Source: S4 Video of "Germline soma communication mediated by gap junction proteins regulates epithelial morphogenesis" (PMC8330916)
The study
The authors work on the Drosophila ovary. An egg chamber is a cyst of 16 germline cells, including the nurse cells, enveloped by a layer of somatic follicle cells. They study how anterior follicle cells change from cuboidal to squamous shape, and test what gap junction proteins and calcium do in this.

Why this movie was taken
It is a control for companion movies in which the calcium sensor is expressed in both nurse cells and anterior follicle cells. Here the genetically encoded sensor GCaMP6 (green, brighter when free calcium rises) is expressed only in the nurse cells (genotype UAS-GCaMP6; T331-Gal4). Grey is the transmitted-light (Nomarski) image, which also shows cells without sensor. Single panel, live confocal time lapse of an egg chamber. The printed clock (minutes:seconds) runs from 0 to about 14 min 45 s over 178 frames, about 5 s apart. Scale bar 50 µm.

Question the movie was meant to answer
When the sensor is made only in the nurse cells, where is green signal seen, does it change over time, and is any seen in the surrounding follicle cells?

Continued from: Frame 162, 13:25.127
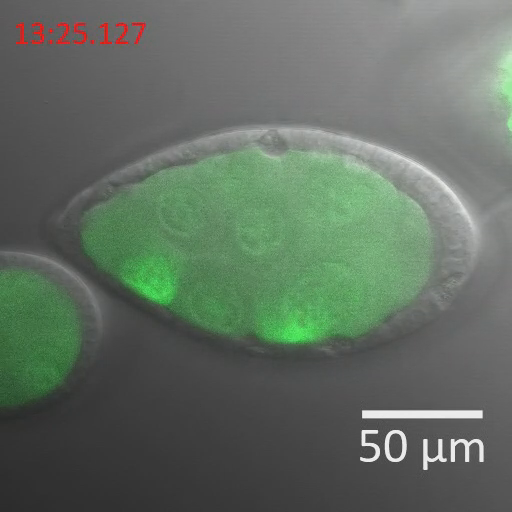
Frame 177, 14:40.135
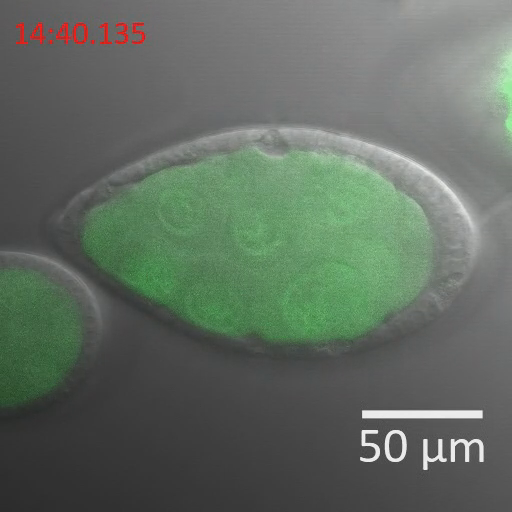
The large posterior cell's calcium rise spreads inward, then is cleared before the whole cell reaches the cortical peak level. By 13:40 the bright region widens along the follicle-facing side and a weaker GCaMP6 glow reaches over the large nucleus. Signal stays strongest at the cortex until about 14:00, falls steeply by 14:15 and is nearly level with its sisters by 14:40, leaving a trace over the nucleus. A gradient held at the cortex for over 30 s suggests continued entry or release there, with diffusion and pumping, rather than release regenerating at full strength across the cell. The same cell was filled far more completely within 5 s at 0:30, so its response strength varies from one firing to the next.

The anterior cell, bright at 13:25, drops sharply by 13:40 and leaves a faint glow, probably nuclear, so its plateau was ending. The sister between the two, intensely bright at the start, stays only slightly raised and never clearly fires. Visible wave-to-wave relay is therefore unlikely in this plane, though a weak messenger could pass. The neighbouring chamber settles to an even, low level.

Beside these peaks, germline light blurs only a few micrometres into the follicle layer and forms no separate signal there, so bright nurse cells do not visibly mimic calcium in follicle cells this thick; without sensor, the follicle cells' own calcium remains unreported.

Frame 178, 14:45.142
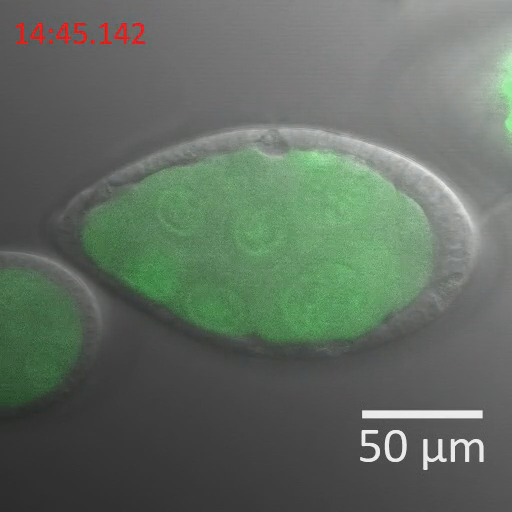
The former long-lasting wave cell starts another calcium rise beside the follicle layer as the movie ends, its third, so the germline remains excitable after almost 15 minutes. At 14:40 its cortex is near the level of its sisters, and 5 s later GCaMP6 signal is raised over a patch roughly 20 µm wide and about 10 µm deep, fading inward with no sharp inner edge. As in earlier onsets, this suggests cortical release or influx before diffusion carries calcium deeper. The patch lies at the same follicle-facing side where the cell's first wave began at 1:15, so that side may hold a recurring trigger or a favoured release site. Whether it grows into a wave or fails as a local rise cannot be known.

Across the cyst, the anterior cell that cleared by 13:40 keeps a faint residual signal with no clear new rise. The neighbouring chamber stays low and even.

The follicle cells directly against the new patch show no evident signal, consistent with sensor being confined to the germline.

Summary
The egg chamber's nurse cells share cytoplasm through ring canals, yet they fire calcium transients mostly out of step, and many fire repeatedly. GCaMP6 shows one cell already high at 0:00, a large posterior neighbour firing at about 0:25, and a third across the cyst at 1:15. This third cell rises again at 6:25 and 14:45; the large posterior cell fires again at 13:15 and probably at 6:20; the small anterior cell is active from 0:10 and 12:30, and another cell at 4:35 and 12:15. Several rises start beside the follicle layer and fade inward, suggesting cortical release or entry, with diffusion working against pumps and buffers. Peaks last from about 10 s to nearly three minutes (1:15–4:10, with partial dimming and refilling), and nuclear signal often fades last. The compartment at the posterior end, probably the oocyte, makes two small local rises (1:50, 3:45) but does not follow its nurse cells at 6:20–6:35. The neighbouring chamber fires too, one cell at 2:20, 4:30 and about 12:50. At 7:55 another of its firing cells is followed by a direct neighbour, hinting at occasional relay. Both chambers fire no clear transient from about 9:10 to 11:40, then restart by 12:00–12:50.

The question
The movie answers this clearly at the visible level. Signal arises only in the germline: weak and nearly even at rest, with intense, changing rises in individual nurse cells, as at 0:00, 2:25, 5:45 and 14:45, and small local rises in the probable oocyte. The follicle layer shows no signal of its own at any stage, even against near-saturated nurse cells (2:25 and 5:45), and none when the germline is quiet (9:10). A narrow blur of germline light enters the layer when a neighbour fires, but it falls to about a tenth within roughly 3 µm, rises and falls with the nurse cell, and forms no cell-shaped patch. In companion movies with sensor in both tissues, individual anterior follicle cells light up brightly, so such signals would be recognisable. Germline light therefore does not visibly mimic follicle-cell calcium here. Two limits remain. Follicle cells without sensor may have unreported calcium activity, and this rim is still fairly thick; a squamous cell only a few micrometres thick would lie within the blur, so the test is weaker for stretched cells.

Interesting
1. A follicle cell between two active nurse cells may be rounding up, dying or injured. A slight notch at 0:00 becomes a rounded body by 2:25 and a granular bulge indenting the germline by 5:45. Nurse cells on both sides fire (1:15, 4:35), the 12:15 rise begins right beside it, and the 14:45 patch lies close by. A damage signal could trigger them, but distant cells fire too, so confidence is low. Test with a death dye and laser ablation of single follicle cells.

2. Rises often begin at the follicle-facing cortex, and one nurse cell restarts there (1:15 and 14:45), suggesting a trigger or favoured release site (moderate confidence; one plane hides other sites, and at 6:20 a rise begins away from it). Germline innexin 4 forms plaques beneath follicle cells, facing innexin 2 (PMC2631599). In the companion movie with the germline innexin Zpg (innexin 4) depleted, nurse cells show no transients while anterior follicle cells still do, which fits a gap-junction contribution, though sensor signal there is low. Test with fast volumetric imaging, innexin knockdown in each tissue separately, and calcium-free medium.

3. Sister cells stay out of step despite ring canals, with one possible relay at 7:55. Repeats come at intervals from about 2 to 12 min and vary in strength within one cell, so no fixed clock is evident. Buffering or narrow passage could isolate the cells (moderate confidence in the independence, low in the cause). Test by uncaging calcium or IP3 in one cell with ring canals labelled.

